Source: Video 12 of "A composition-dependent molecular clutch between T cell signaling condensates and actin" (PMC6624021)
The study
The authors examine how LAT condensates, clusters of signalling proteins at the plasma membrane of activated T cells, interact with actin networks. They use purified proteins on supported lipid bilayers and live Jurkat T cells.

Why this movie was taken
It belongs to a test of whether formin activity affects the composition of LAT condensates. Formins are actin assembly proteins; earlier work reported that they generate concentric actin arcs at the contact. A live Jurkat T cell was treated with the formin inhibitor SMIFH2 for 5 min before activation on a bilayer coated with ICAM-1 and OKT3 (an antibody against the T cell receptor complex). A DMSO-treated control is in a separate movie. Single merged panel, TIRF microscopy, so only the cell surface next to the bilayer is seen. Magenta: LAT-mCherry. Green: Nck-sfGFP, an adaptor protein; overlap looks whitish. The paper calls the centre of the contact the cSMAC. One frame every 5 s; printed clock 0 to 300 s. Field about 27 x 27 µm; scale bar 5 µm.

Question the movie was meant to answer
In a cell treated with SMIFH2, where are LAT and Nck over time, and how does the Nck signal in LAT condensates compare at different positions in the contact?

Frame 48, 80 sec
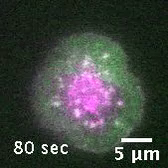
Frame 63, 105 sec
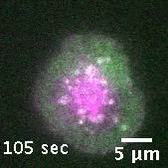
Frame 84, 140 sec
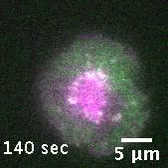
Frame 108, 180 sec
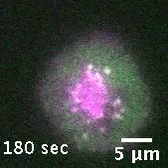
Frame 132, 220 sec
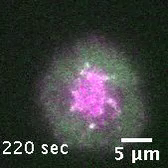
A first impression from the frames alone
Condensates shift toward LAT at the outer border of the haze, not at the cSMAC rim, and where haze is thin they reach the rim still Nck-bearing. Seen: three condensates turn LAT-dominated while still outside the dense LAT, each as it enters Nck-poor haze: the flank one at about 65-75 s, the one on the Nck-poor side at about 85 s, and the one below the cSMAC from about 230 s. By contrast, the pair docking at 120-135 s and the upper arrival at 180-195 s cross little haze and stay whitish up to the rim. Inference: the step in composition may be set by a membrane or cortex zone outside the cSMAC, perhaps different in actin, phosphatase access or adhesion, and this zone is not equal around the cell. A plain alternative is that small condensates borrow the colour ratio of their surroundings; only the flank condensate showed a clear Nck drop with level LAT.

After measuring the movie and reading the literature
Condensate colour shift comes mostly from its background
In one formin-inhibited T cell, signalling droplets seem to turn magenta before reaching the centre, but this is mostly the surrounding haze showing through: all seven tracked droplets kept most of their measured Nck, although four lost slightly more than a constant-composition simulation predicts, two of them on the side said to be spared.

T cells gather signalling condensates at the contact edge and carry them to the centre. In control cells these lose the adaptor Nck; under SMIFH2 the authors report that Nck stays. The first reader saw condensates turn magenta in LAT haze outside the centre, while those from above stayed whitish, and proposed a composition-setting zone.

The colour change is real in the pixels. Total Nck/LAT fell from 1.17 to 0.75 in the flank condensate, 0.98 to 0.78 in the left and 0.98 to 0.77 in the lower one, but 1.14 to 1.04 in the upper pair. In 7 of 7 tracks it follows the local background, partly because background is included in it. LAT haze is about as strong above as elsewhere at 50-85 s, and modestly weaker above at 170-200 s; the larger difference is diffuse Nck, 113-124 grey levels above against 71-94 elsewhere.

Compression mixes the channels, so I slid artificial spots of constant composition over this cell's background and encoded them. They showed a similar magenta shift on the left, lower and right sides and stayed whiter above. The authors' separate channels of this cell agree: Nck spots persist where the merge is magenta. The same measure finds low-Nck spots in control movies, 26% and 36% below 0.5 against 1% here.

Background is not everything. In 4 of 7 condensates (flank, left, upper arrival, top) net Nck/LAT fell more than in any of 20 constant-composition simulations; a fifth equalled the lowest; two showed no loss. Simulated loss of a quarter gives values close to those four. This is a small loss, and two of the four lie on the side said to be spared. It fits the paper's own Fig. 6A, which falls to about 0.65 in the innermost SMIFH2 bin. Bleaching, about 10% over 150 s in the paper's plot, could add a few percent.

A step at the haze border was tested in the four tracks that cross it. The left track favours a step, the lower one barely, lower-left is tied, and the flank one, which suggested the idea, is clearly gradual, with a Nck dip that recovers. Right-side spots are somewhat poorer in Nck than others at equal background, which speaks mildly for a local effect.

Seen: colour shift, small net losses. Untested: any cause, since actin was not imaged, and SMIFH2 also hits myosin. The claim rests on one compressed movie of one cell; raw channels from several cells would settle it.

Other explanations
1. Partial, gradual Nck loss near the centre despite SMIFH2, added to the colour effect (about 0.7 that it is real here). For: 4 of 7 below all simulations; Fig. 6A falls to about 0.65 in the innermost SMIFH2 bin. Against: 2 of 7 show none; small; depends on simulated compression.
2. An outer-haze zone that strips Nck on some sides only (about 0.07). For: left fits a step better than a line at about 80-85 s, the moment the reader named; right-side spots at background ratio 0.6-0.8 have net 0.80 against 0.92 left and 0.89 below. Against: flank is gradual and its Nck recovers; below and lower-left do not favour a step clearly; 2 of the 4 losing condensates (top, upper arrival) are on the supposedly spared side.
3. Compression hiding a larger loss (about 0.2). A drop to 0.4 reads 0.47-0.78 and to 0.7 reads 0.75-0.98. A halving would read 0.59-0.77 of the start in these tracks; observed values are 0.76-1.05, and each lies above its own halved simulation. So halving is disfavoured, mild loss is not.
4. Bleaching (minor). The paper's plot for SMIFH2 cells declines by about 10% in Nck/LAT over roughly 150 s, in the direction of the loss; tracks last 35-80 s, so it can add only a few percent. Regular frames argue against splicing.

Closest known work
PMC6624021 (opened; source, nearest): same cell and assay; radial Nck loss in controls, near-constant with late partial drop under SMIFH2. Left as new: only the claimed haze border and side difference, which are not supported here.
PMC7870797 (opened, passages): review; microcluster proteins leave LAT clusters at different rates; no haze or position dependence found.
PMC8121067 (opened, passages): SMIFH2 also inhibits myosin 2 and retrograde flow, so residual effects cannot be assigned to formins alone.
PMC12936205 (opened, passages): WASP couples microclusters to outward actin waves, missing in Jurkat; no Nck border in passages read.
PMC5560663 (search listing only): actomyosin arcs in the mouse T-cell pSMAC.
None of 6 searches listed a paper describing a haze-border step.

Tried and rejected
Corrections on review: the first version said three of four droplets and no net step in the left track; seven were tracked, and the left track does favour a small step. It also called the thin upper haze simply wrong; at 170-200 s haze is modestly thinner there. Offsets used for ratios in a check were wrong (42, 8); redone with 31, 23. Net ratios near 1 at face value rejected because of the codec; tested with injected spots. Tail of the 'below' track after 260 s jumps to another spot and was left out. Control movies have other display scaling. In a check the simulated loss runs are only 3 each.

